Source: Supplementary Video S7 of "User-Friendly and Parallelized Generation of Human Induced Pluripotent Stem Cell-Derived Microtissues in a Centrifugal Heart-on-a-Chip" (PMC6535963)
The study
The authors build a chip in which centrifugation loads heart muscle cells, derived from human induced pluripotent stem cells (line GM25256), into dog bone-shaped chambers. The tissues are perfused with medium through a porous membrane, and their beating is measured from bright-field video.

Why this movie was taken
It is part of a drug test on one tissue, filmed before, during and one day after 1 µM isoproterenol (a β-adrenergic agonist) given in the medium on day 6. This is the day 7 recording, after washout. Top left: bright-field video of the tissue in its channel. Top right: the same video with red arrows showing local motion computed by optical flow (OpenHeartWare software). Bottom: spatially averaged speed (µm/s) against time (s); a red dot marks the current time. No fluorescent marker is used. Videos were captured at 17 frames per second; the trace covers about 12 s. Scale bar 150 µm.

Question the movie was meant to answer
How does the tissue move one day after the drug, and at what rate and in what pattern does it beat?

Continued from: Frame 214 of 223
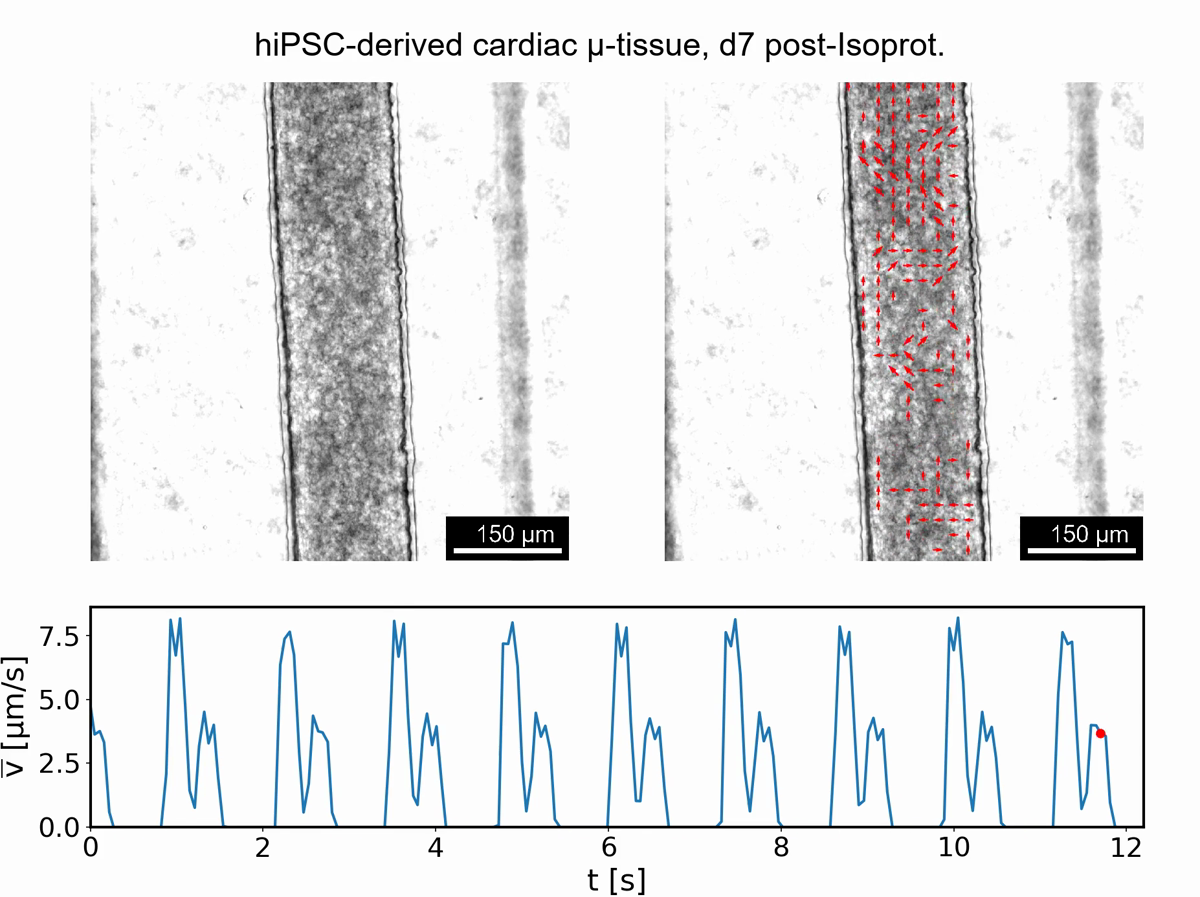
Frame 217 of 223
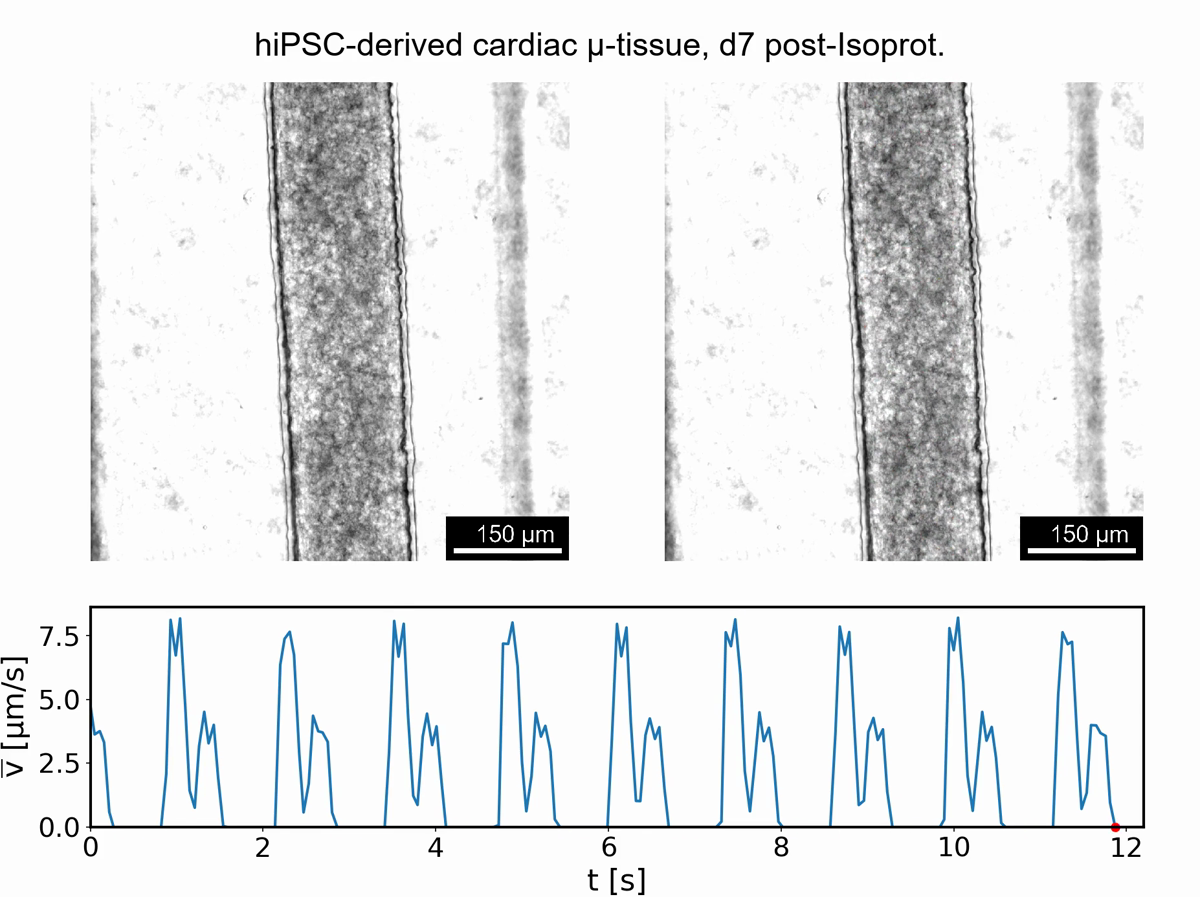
The tissue completes its ninth relaxation and returns to mechanical rest. Mean speed holds near 3.6 µm/s for one more frame, then falls to about 1.0 and to zero by 11.9 s, roughly 0.7 s after this beat began. The next beat would be due at about 12.4 s.

Lengthening ends in a regional order. Movement in the upper third narrows to one flank while cells below the middle, especially along the opposite flank, move toward the upper end. The last motion lingers on one flank at mid-strand, on the other lower down and in a few cells at the lower end. A similar mid-strand, near-edge pattern ended the opening beat, supporting stable differences in stiffness, alignment or calcium removal.

The abrupt stop exaggerates how suddenly force decays, since slow movement falls below detection. What remains is small, though: cells already lie within about 0.1 µm of rest on average, from about 0.7 µm at full contraction.

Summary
The strand is a self-paced heart muscle tissue: some of its cells presumably depolarise spontaneously, gap junctions spread the excitation, calcium release drives sarcomere shortening, and calcium removal with elastic recoil restores length. The movie shows only the motion; this chain is known from other work.

The tissue opened early in a relaxation and was still by about 0.3 s. It then beat nine times, starting at about 0.85 s and every 1.3 s until about 11.2 s. In each beat the visible strand was first drawn toward its upper end, and within about 0.1 s upper and lower regions had come 0.8 to 0.9 µm closer, under half a percent. This shortening was held for about a quarter of a second while cells slid partly back and sideways. Mean speed reached about 8 µm/s in that fast phase and nearly stopped about 0.35 s after onset. Relaxation followed at about 4 µm/s, first as a shift mainly toward the lower end and then as a return to rest. Cells were still about 0.7 s after onset, leaving roughly 0.6 s of rest. The ninth beat ended by 11.9 s.

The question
One day after isoproterenol, the tissue beats spontaneously and regularly at 46 to 47 per minute on the drawn time axis, with no skipped, extra or failing beats (that axis implies about 18 frames per second; at the stated 17 the rate would be near 43). Each beat has a fast phase, a brief near-stop, a slower phase and a rest (frames 7, 17, 18, 24 and 217). The visible segment beats as one unit, with axial, oblique and sideways movement in fixed regions (frames 18, 68, 95 and 214). Bright-field displacement from rest supports the phase assignment: cells leave rest in the fast phase and return in the slow one.

This movie alone cannot show recovery, but the companion recordings can be compared on the same kind of time axis. The tissue beat at about 46 per minute before the drug and about 120 during it, so its rate is back to the pre-drug value. The beat itself is not identical: detectable motion lasted almost 0.9 s before the drug, with a near-zero pause between the phases, and lasts about 0.7 s here. An extra day in culture, a lasting drug effect or different image contrast could each explain that.

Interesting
First, the tissue repeats its regional motion map: displacement maps from different beats correlate at about 0.97 or better, and the greatest mean displacement stays at 0.68 to 0.70 µm. This could reflect fixed differences in cell alignment, stiffness or anchorage. I am confident of the repetition, less of the cause. Staining sarcomeres and vinculin after filming, with calcium or voltage imaging at hundreds of frames per second, would separate structure from activation order.

Second, the double speed peaks have a mechanical counterpart. Axial motion in many cells reverses between them: toward the upper end and then partly back in the fast phase, toward the lower end and then back to rest in the slow phase. I am confident of the reversal. A tug-of-war, in which one part of the strand contracts and relaxes slightly before another, is a guess; in iPSC heart-cell sheets, late-relaxing regions may likewise be passively stretched [PMC7511828]. Pacing from either end would test it: the order should flip if activation sets it, and stay if structure does.

Third, the tissue covers nearly twice as much path in the fast phase as in the slow one (about 1.75 versus 0.95 µm). The back-and-forth sliding explains most of this. A relaxation tail does continue below detection, but only about a tenth of the displacement remains when measured motion stops. I am fairly confident of that small size in this tissue; tracking displacement alongside calcium, with and without partial SERCA inhibition, would show whether calcium removal sets it.

